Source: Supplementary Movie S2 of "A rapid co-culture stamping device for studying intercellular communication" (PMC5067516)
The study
The authors built a removable PDMS microfluidic stamp that lays down two adherent cell types in alternating stripes on a culture dish. They use it to study how neighbouring cell types affect each other's growth and migration.

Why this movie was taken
It shows mouse cardiac-derived mesenchymal stem cells (SC) co-cultured with mouse aortic endothelial cells (EC, from a p53-deficient mouse). SC express EGFP (green); EC are unlabelled and seen only in the grey transmitted-light image. Each cell type is injected from its own inlet into interlaced dead-end channels; the narrow restriction at each channel end lets air out. Cells attach for about 4 h, then the stamp is peeled off and mixed medium (1:1) is added. The first frames show the stamp in place, with its channel walls visible. Single field, live time lapse; the methods give 30 min steps over 7 days for co-culture (20 min over 6 days in another section). No clock is printed. Scale bar 200 µm.

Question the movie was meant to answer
How do the two cell types move, change shape and arrange themselves relative to each other over time when they share one surface?

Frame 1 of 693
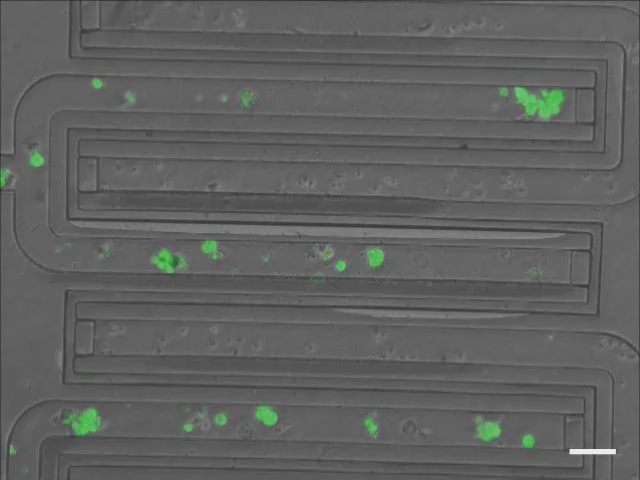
Two adherent populations have been set down as separated neighbours, and the experiment asks what each does once the barrier between them is gone. The cardiac mesenchymal stem cells (SC) carry EGFP; the aortic endothelial cells (EC) are unlabelled and lack p53, which normally restrains division after damage or stress, so they may expand readily. In culture, both types bind adsorbed matrix proteins through integrins, then build actin protrusions to spread and crawl. Mesenchymal cells tend to become elongated and roam, whereas endothelial cells tend to form cohesive sheets. Contact and secreted factors could alter either behaviour.

At this moment the cells are confined and have barely begun to spread. The stamp walls still keep EGFP-positive SC and unlabelled EC in alternating channels, with bare surface between. Most SC are rounded, and many sit in clumps, including one packed near a channel's dead end, probably carried there by the loading flow or already aggregated in suspension. EC are sparser, mostly single and small, some with slightly irregular outlines that hint at early attachment. A few cells in the SC channels show faint, patchy or no EGFP; these may be low expressers or damaged cells. One still frame cannot show how firmly any are attached.

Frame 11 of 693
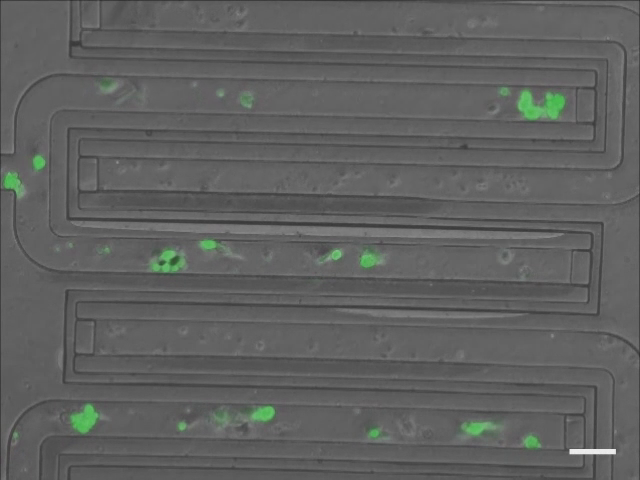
The SC are moving from settling to spreading, and they do so well before the EC. Several once-round SC now put out tapering processes: one in the middle SC channel keeps a bright, round body with a thin tail, and a clump in the lowest channel has drawn out along the channel axis. This is probably integrin adhesion letting actin push out protrusions. One SC near the bend of the upper channel has become faint beside flattened, elongated outlines; it has probably spread thin, leaving less EGFP in the light path, though EGFP loss from a damaged cell is possible.

The large dead-end aggregate progressively opened into a U and is now two lobes joined by a weak bridge, so its cells are rearranging, perhaps as pull on the substrate competes with cell-cell adhesion. Other clumps remain compact. Most EC are still small, with some local shifts but no clear spreading. The walls remain, so none of this requires SC-EC contact.

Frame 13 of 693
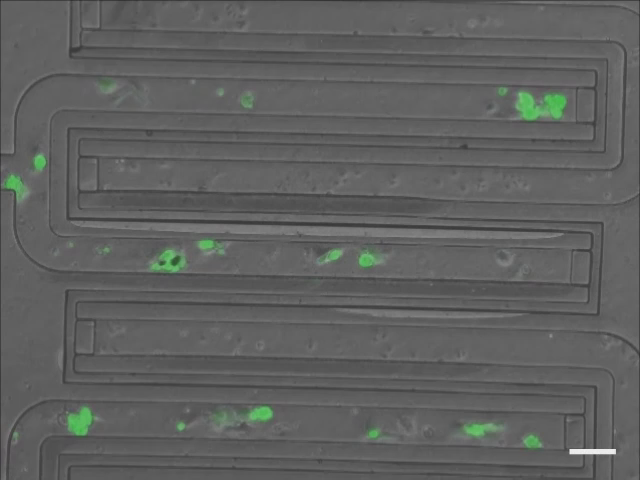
The SC clumps are now reshaping, while single SC extend and retract processes rather than simply spreading outward. In the middle SC channel, the clump that looked like separate round cells packed around two dark bodies becomes smoother and more angular. Its cell boundaries blur, with a corner drawn out along the substrate. Its cells are probably flattening against one another as cadherin contacts and actomyosin tension pull on them and integrins grip the dish. The two bodies stay inside this dark-cored clump. They show little EGFP of their own and look darker than the bare dish, so they are probably something dense that the SC hold, such as debris or dead cells, rather than open holes.

The SC beside it loses its long thin tail and keeps shorter EGFP-containing protrusions, so weak adhesions probably released as the cell repositioned. Farther along, the thin-tailed SC has a longer, less round body, consistent with continued spreading. The dead-end aggregate's lobes remain close, with only a tenuous connection, so separation is not clearly complete. EC still show no clear spreading, and the walls still prevent SC-EC contact.

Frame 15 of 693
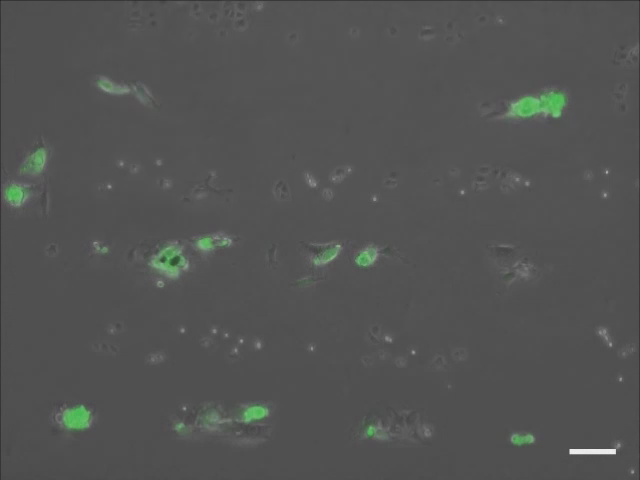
The barrier is gone: the stamp has been peeled away, and most cells stay in their original stripes, so their adhesions withstood peeling and the medium change. SC and EC now share one surface and medium, with bare substrate between stripes and no visible crossing yet. Adhesion was uneven: the elongated SC cluster near the dead end of the lowest channel has vanished, probably torn off or rinsed away, although its smaller neighbour remains nearby. Small round SC in the middle of the top stripe are lost too.

Several SC are spreading: one at the upper bend has become a broad oval, and the dead-end aggregate's outer lobe extends a tapered process, consistent with actin-driven protrusion. A thin, faint SC lies along the former wall line of the middle channel, where weak EGFP was already present. EC lag, mostly small or round and refractile, but one now has branching processes. Removing the PDMS also sharpens such outlines, so some spreading may predate release. The dark-cored clump keeps both dark bodies as its rim starts to spread, so its cells hold on to them through peeling.

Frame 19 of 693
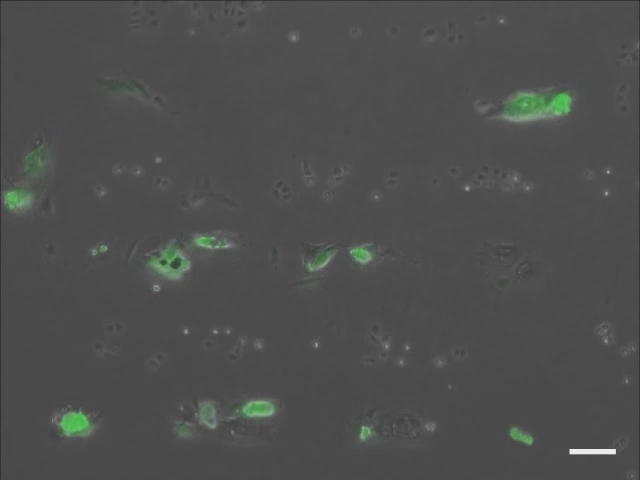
SC spreading now reaches into the aggregates, and the EC have begun to flatten too. The dead-end aggregate, which earlier seemed to be splitting, has rejoined into one long body. Its outer lobe has flattened and dimmed while a compact, bright knob remains at the other end, as if cells are leaving a mound to grip the dish. The upper-bend SC and the thin pair in the top SC stripe also lose EGFP intensity. In the bend SC the peak falls by about a third while its summed EGFP falls by only about 15%, so thinning is likelier than EGFP loss, although the whole image also steps slightly darker here. In the lowest SC stripe, the bright oval SC lengthens into a smooth rod, while the small SC doublet pivots one way and then back, suggesting weak anchorage.

Several refractile EC become flat, dark pairs or small groups, consistent with adhesion catching up. Others stay round, and one in the uppermost EC stripe rounds up, perhaps to divide or detach. The stripes remain separate.

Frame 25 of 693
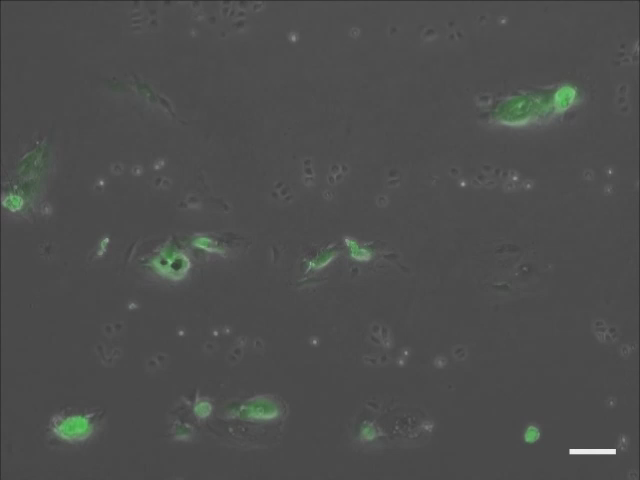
The SC are now diverging: some flatten further while others pull in and round up. The dead-end aggregate's body thins into a broad sheet as its end knob becomes a smooth sphere on a narrower neck, so cells gripping the dish spread while the knob stays held mainly by its neighbours. The upper-bend SC also widens and dims. In the lowest stripe, the rod spreads into a tapered fan, probably by actin-driven protrusion, but the weak SC beside it rounds. The doublet compacts early into one ball; weak adhesion with cortical tension would explain this, though one cell may overlie the other.

The thin-tailed SC quickly extends and keeps a tapered arm toward its neighbour. Several EC lose refractility and flatten in place, with no stripe mixing. The rounded EC in the uppermost stripe has stayed round for a little over an hour and has not split. That is still within the time a cell can spend rounded for mitosis, so division, poor attachment and damage all remain possible.

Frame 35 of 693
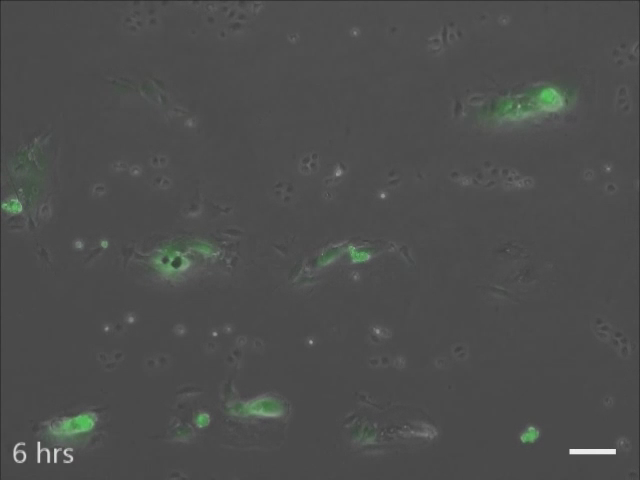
The EC have begun to divide, while the SC aggregates dissolve into attached, multicellular patches. In the uppermost EC stripe a flat EC rounds into a refractile ring, holds it for about an hour, turns lobed and re-flattens as apparently three cells. Rounding followed by more flat cells fits mitosis. A three-way split would be unusual; in other cells p53 loss makes multipolar mitosis more frequent (PMC3208627), but nuclei are not visible here. The rounded EC nearby shrinks to a small, unspread body, so damage or death fits it better than division.

Among the SC, the dead-end aggregate draws its round knob back onto a thickened neck while its flat part spreads and dims, and nearly EGFP-negative cells fan out beyond its outer edge. In the middle stripe, the dark-cored clump merges with the SC beside it, and the thin-tailed pair forms a continuous arch, probably through cell contacts shared between well-gripped cells. Other SC stay loosely held: the balled doublet turns lumpy without spreading, and the knob near the upper bend becomes granular, perhaps from blebbing or damage. One weakly labelled cell by the arch rounds, turns refractile and re-flattens, which could be contraction or division. Most EC flatten in place, and the stripes remain separate.

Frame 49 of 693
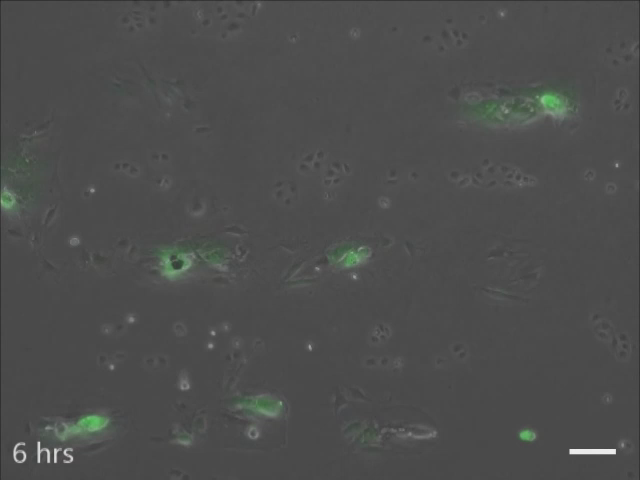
The SC patches are loosening as some cells leave to spread or crawl while their cores stay compact. The middle-stripe arch was less stable than I suggested: its bright cell pulls into a triangle, then an oval patch, leaving thin, weakly labelled cells as separate spindles. Contractile tension probably outpulled weak cell-cell contacts. In the dark-cored clump, the two dark bodies are drawn against each other while the neighbouring SC dims among spindle cells, consistent with flattening.

The small round SC to its left shifts, then abruptly becomes a faint, flat outline. The bright ball in the lowest stripe also disappears abruptly, but detachment or EGFP loss through rupture is as plausible as spreading. The upper-bend knob turns smooth, weakening my damage reading.

Several refractile EC flatten into small groups without crossing. In the uppermost stripe, one EC in a small group rounds for less than an hour and the group then holds one more cell, again fitting division. Above the lowest SC stripe, a spindle cell turns and rounds, perhaps for mitosis.

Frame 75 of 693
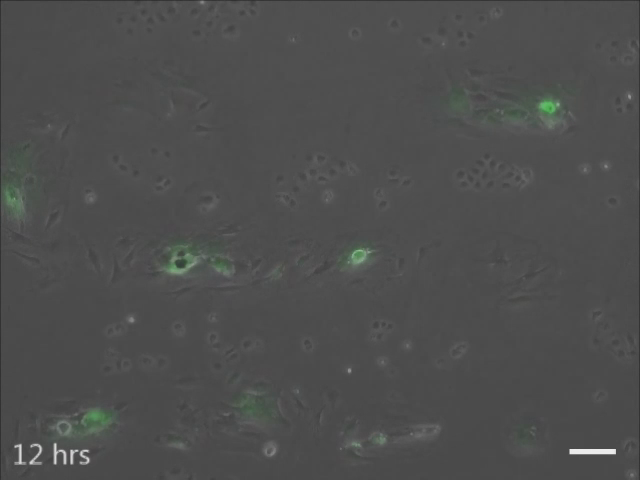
The SC are shifting from clumps to thin sheets and mobile spindles, while the EC consolidate into cohesive islands. The balled doublet in the lowest stripe turns lumpy, flares outward and then dims into a broad patch. That stepwise course fits adhesion finally overcoming cortical tension, though EGFP leakage could add to the fading. The nearby fan also thins, and spindle cells extend through the dead-end aggregate as its knob shrinks. Weakly labelled spindles now string along the middle stripe between the clumps, probably low-EGFP SC crawling out. In contrast, the triangular SC contracts into a ring-like body with short processes, perhaps around another cell or a vacuole. In the dark-cored clump the two dark bodies move apart again, with a strip of EGFP-positive cell between them.

EC below the dead-end aggregate pack from a row into a rounder island and seem slightly more numerous, consistent with cohesion and some proliferation. The stripes remain separate. The rounded spindle cell re-flattened without clear daughters, weakening my mitosis suggestion.

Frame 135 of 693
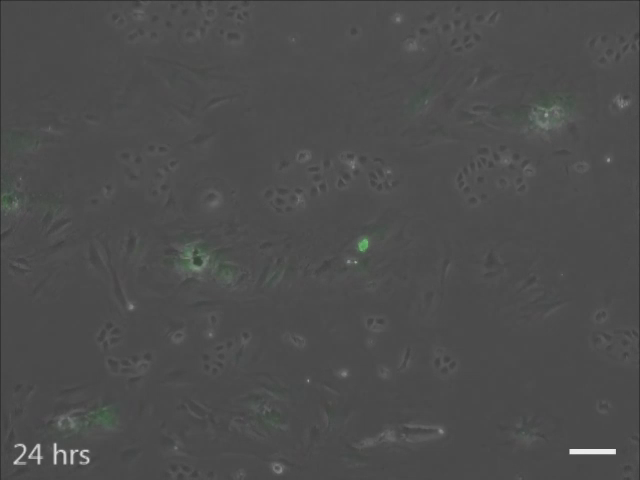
The EC are growing into multicellular islands while most SC flatten further. Small EC groups become more populous between about 15 and 27 h; several cells within or beside them briefly turn refractile, then more flat cells appear there. In the island below the dead-end aggregate, one elongated, lobed refractile body gives way within half an hour to flat cells joined to their neighbours, the course expected of division. Loss of p53 probably helps. That island opens into a horseshoe around a sparse centre, so its cells move outward while largely staying together.

The contracted triangular SC re-spreads into a dim, broad spindle, then abruptly becomes a bright compact body beside two bright fragments. Its earlier contraction was reversible. The renewed brightness suggests that thinning, more than EGFP loss, caused its dimming; the latest rounding could be mitosis, detachment or death. One thin SC spindle between the clumps likewise rounds into a bright ball and flattens again within an hour. The dead-end aggregate's knob abruptly loses most EGFP but leaves a lumpy mound, making rupture or loss of a bright cell plausible. Unlabelled spindles now reach between stripes, probably low-EGFP SC, but broad mixing is not evident.

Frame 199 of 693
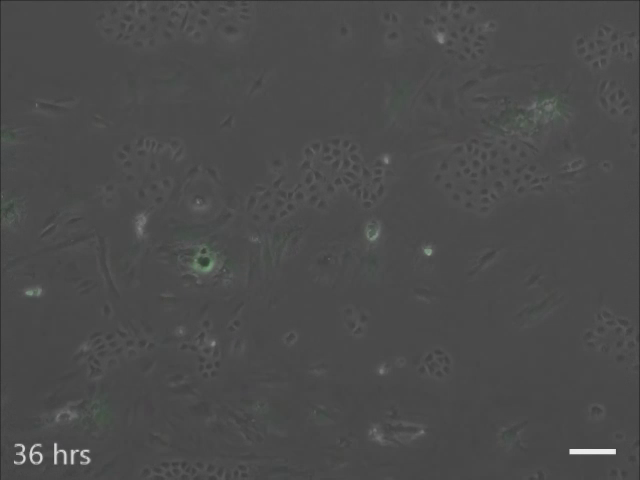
The EC are now clearly out-expanding the SC, growing as cohesive sheets. The horseshoe island below the dead-end SC aggregate fills its sparse centre, then widens into a disc with roughly twice as many cells. Its neighbour joins from separate clusters into one continuous band. Refractile doublets appear repeatedly at the island rim and flatten within an hour into extra cells, so division feeds this growth over about 13 h, probably eased by p53 loss. Island edges now approach or touch SC spindles, yet the EC stay together, probably through cadherin junctions, and do not visibly mix.

The original compact SC dwindle. The dark-cored clump draws its EGFP-rich material into a ring around its dark bodies, consistent with contractile tension, while the dead-end aggregate loosens into a granular patch. The compact bright SC stays round for about 11 h, then abruptly loses most EGFP and leaves a refractile body. That is far too long for mitosis; death with membrane leakage fits better. At the very end three flat, dim cells between the islands round up, two of them becoming EGFP-bright. Such cells can therefore be SC whose EGFP was too spread out to see, and they may be entering mitosis.

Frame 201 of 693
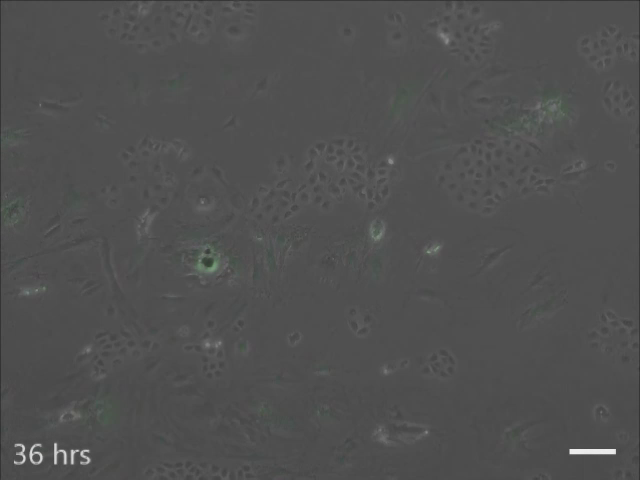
Three SC-like cells that had just rounded up are now stretching out again, most likely in the last steps of division. The bright SC at the far end of the middle stripe becomes a short streak with separate EGFP-containing clumps, and the two-lobed bright SC on the opposite side of that stripe does the same. A granular, nearly EGFP-negative cell near the dark-cored clump draws out into a forked shape. All three were flat within the last hour, and rounding, splitting and re-spreading at this pace fits mitosis better than slow recovery of lost adhesion, although separate daughters are not yet clear. The dead-end aggregate becomes less lumpy and more fibrous, consistent with cells aligning and pulling along the substrate. In contrast, the dark-cored clump keeps its EGFP-rich ring.

A weakly labelled spindle, probably an SC, now extends to the edge of a lower EC island, and a small EGFP-positive patch appears beside the neighbouring island. SC and EC contact is therefore becoming local, without mixing. In that neighbouring island, one refractile cell is replaced by two, probably daughters, though a second cell rounding is possible. The whole field also shifts and brightens here, so the dish may have been disturbed.

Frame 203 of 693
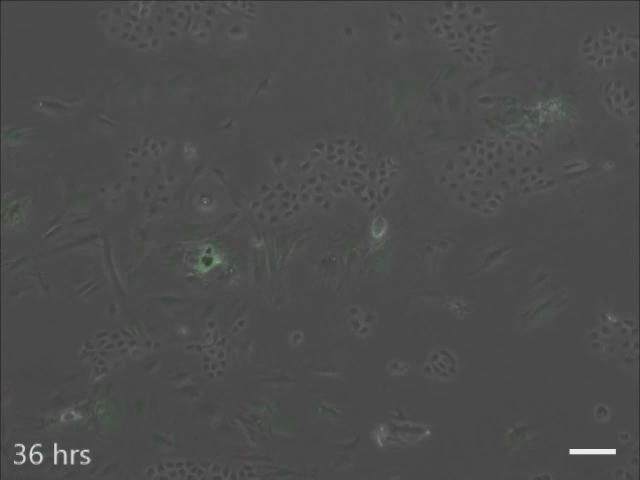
Both cell types are completing divisions. Each of the three SC-like cells that rounded and stretched is now replaced by two flat, dim cells in the same place: the two bright streaks at opposite ends of the middle stripe and the forked, nearly EGFP-negative cell near the dark-cored clump. Flat to round to two flat cells within about an hour and a half is the course of mitosis. EGFP fades from view as the daughters thin, so dim SC are easily missed.

The EC do the same inside their sheets. In the lower islands, a refractile pair and a single refractile cell at the edges give way to flat cells packed into the same groups, and the upper EC island does likewise. Division followed by re-adhesion feeds island growth, although loss of loose dead cells from on top could look similar in any one case.

The dark-cored clump survives, but its EGFP-rich ring becomes angular with drawn-out corners around its dark bodies, probably as contractile tension is concentrated at a few adhesions. Spindles and EC still do not visibly mix.

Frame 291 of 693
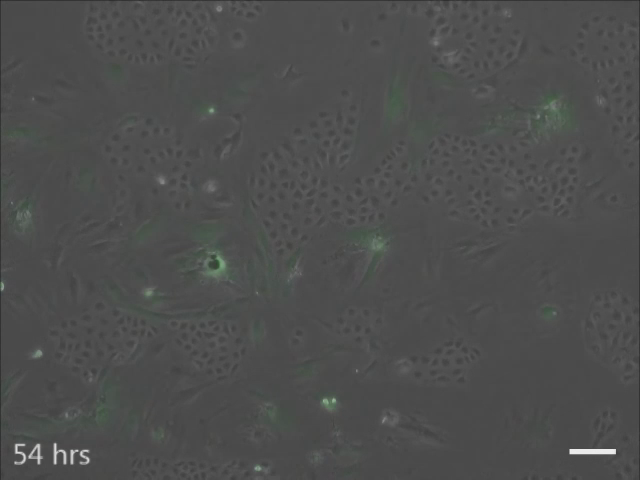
Both populations are dividing, but the EC stay cohesive and their islands are starting to fuse. The central EC sheet first loosens and gains gaps; around 48 to 52 h several of its cells round up together, many as refractile doublets, then a denser, continuous sheet replaces them. Such doublets followed by a rise in cell number point to mitosis, probably eased by p53 loss, though some rounded cells may have died. The sheet now nearly meets its larger neighbour.

SC spindles lie along the sheet's lower flank, where the EC narrow to a wedge between them. SC may steer the EC edge by crowding or matrix alignment, but mixing remains minimal. The ring-shaped SC below the sheet collapses into a spiky EGFP-positive patch with long processes, while the dark-cored clump keeps its EGFP-rich rim.

In the SC areas, flat, dim cells repeatedly round into EGFP-bright bodies and re-spread at the same spot, often in one to two hours. One in the lowest SC stripe separates into two bodies joined by a thin strand, which then flatten, and another is two-lobed at the end of this interval. SC division explains this better than drifting cells. One bright cell instead leaves a lasting compact speck, so some cells or daughters probably die.

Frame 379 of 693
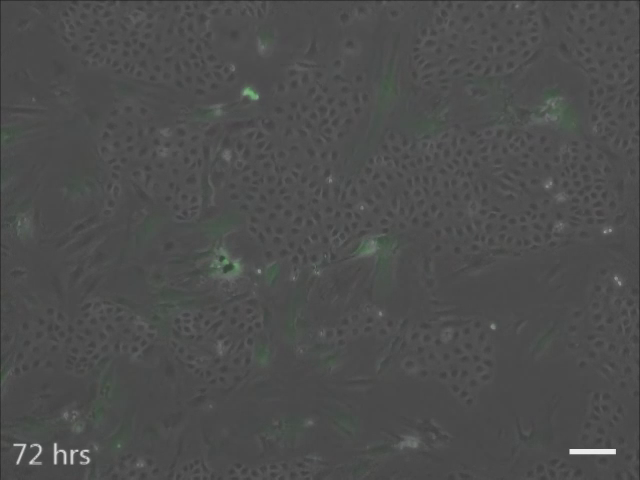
The EC islands are fusing into one epithelium-like sheet, with growth filling the remaining gaps. The central EC sheet and its larger neighbour join without a visible seam and become denser, while the island on the other side advances until only a narrow strip with thin spindle cells separates them. Refractile cells appear and disappear around that closing gap as flat EC accumulate, consistent with continued division. The lower islands also expand, so this is more than migration of one sheet.

SC yield space but are not simply overrun. The spiky SC below the sheet draws out into a streak along the EC edge, then becomes more compact again. Spindles and EC remain sorted, probably through different adhesion molecules and crowding. An SC streak still occupies the notch above the sheet, and the dark-cored clump keeps both dark bodies as it creeps toward the EC sheet.

SC also keep dividing. The EGFP-bright pair dims over about two hours into a faint, broad patch, as re-spreading daughters would. Elsewhere a bright rounded SC separates into two dim, spreading cells, and near the notch another forms a two-lobed body at the end. Because the EC sheets still expand, SC division does not keep pace with them.

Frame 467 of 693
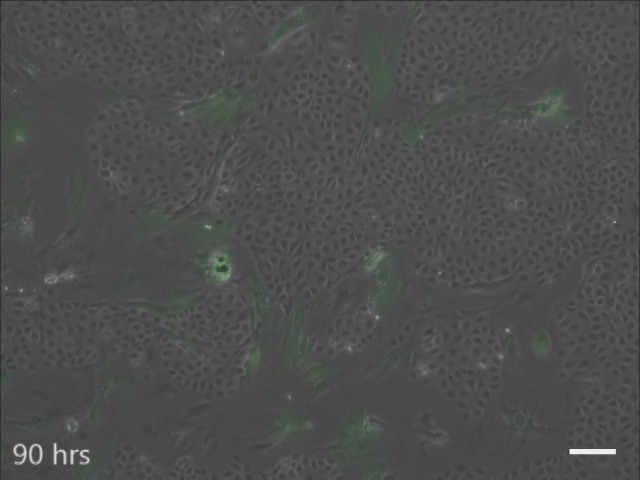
The EC are still multiplying, but the SC now decide where their sheets can join. The island beside the central sheet fills its notched lower edge, where two refractile cells give way to flat EC, then becomes a smoother, more crowded disc. That course fits division plus junctional tension rounding off the edge. Above, EC sheets close most gaps and meet the central sheet, yet the disc stays separate: spindles in its dividing strip gather into a thicker, aligned, cord-like bundle. My earlier suggestion that this gap was closing was premature.

The surviving SC are squeezed into bands and pockets. One band between the upper EC sheets narrows toward a wedge and shows stronger EGFP, perhaps because its cells are crowded or thicker. The dark-cored clump holds its spiky form, then late on retracts into a compact ring around its two dark bodies, probably as actomyosin tension overcomes peripheral adhesion. In the SC pocket above the central sheet, an EGFP-bright SC rounds, becomes two-lobed and re-spreads in about an hour, probably dividing. In the SC territory beside the disc, a rounded cell re-flattens and a refractile pair appears later; division there is possible but unresolved.

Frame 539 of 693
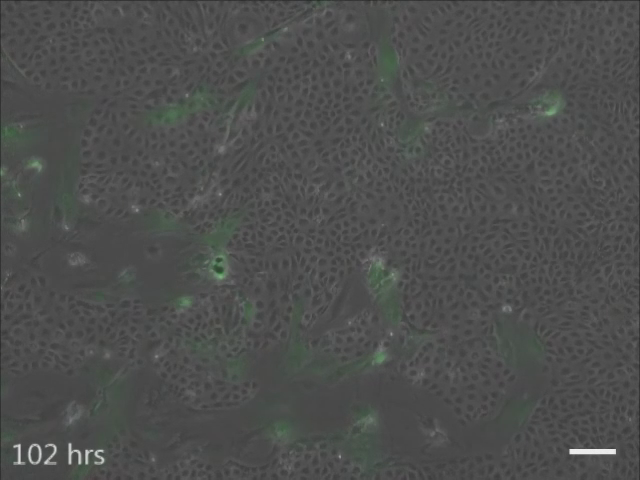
The EC are now breaking through the SC barriers, so my view that SC decide where EC sheets can join holds only temporarily. The spindle bundle isolating the disc narrows slowly into a straight, refractile cord, then breaks up quickly near the end, leaving bright remnants and a nearly continuous EC sheet. The band beneath the largest EC sheet does much the same: it thins to a bright thread, then vanishes as the island below joins. Refractility before failure suggests the SC were being squeezed thicker or lifted as EC crowding and their own contractile tension overcame adhesion; dying cells could look similar.

Below the dark-cored clump, another seam closes, stranding small EGFP-positive SC pockets among EC. The clump itself keeps its ring and both dark bodies even as EC press close. Broad SC areas persist where the cells are not reduced to thin strips. In the large lower one, a flat SC rounds, becomes two bright bodies and flattens again in about an hour, so SC still divide there. In another, compact EGFP-bright bodies appear only at the end, perhaps rounding, dividing or dying SC.

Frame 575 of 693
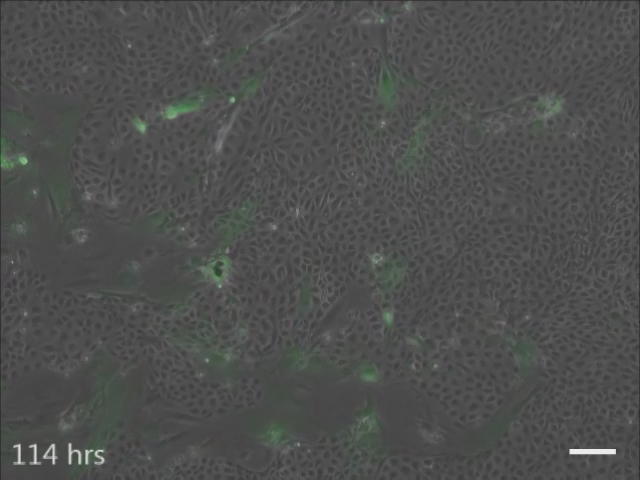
The EC sheet is now nearly continuous, so competition shifts from closing seams to squeezing the SC trapped inside it. In the upper EC island, a broad, dim SC pocket holds for hours, then abruptly contracts into a bright streak with a separate bright fragment. Other SC do not brighten, so EGFP-containing cytoplasm probably thickened locally as actomyosin tension overcame adhesion; early death is also possible. The branched SC band in the upper sheet breaks up more slowly, leaving a tapered spindle and an isolated patch as EC fill between them. The dark SC wedge beside the remaining central patch narrows too.

The dark-cored clump goes the other way late on: its ring flares into an angular skirt while its two dark bodies stay pressed together, so its contraction is reversible. Broad SC areas change little, perhaps because many anchored neighbours share the load. The bright bodies in one of them stay nearly in place, making drifting debris less likely than attached, rounded SC. A compact EC whorl forms and loosens at that island's corner, suggesting local crowding.

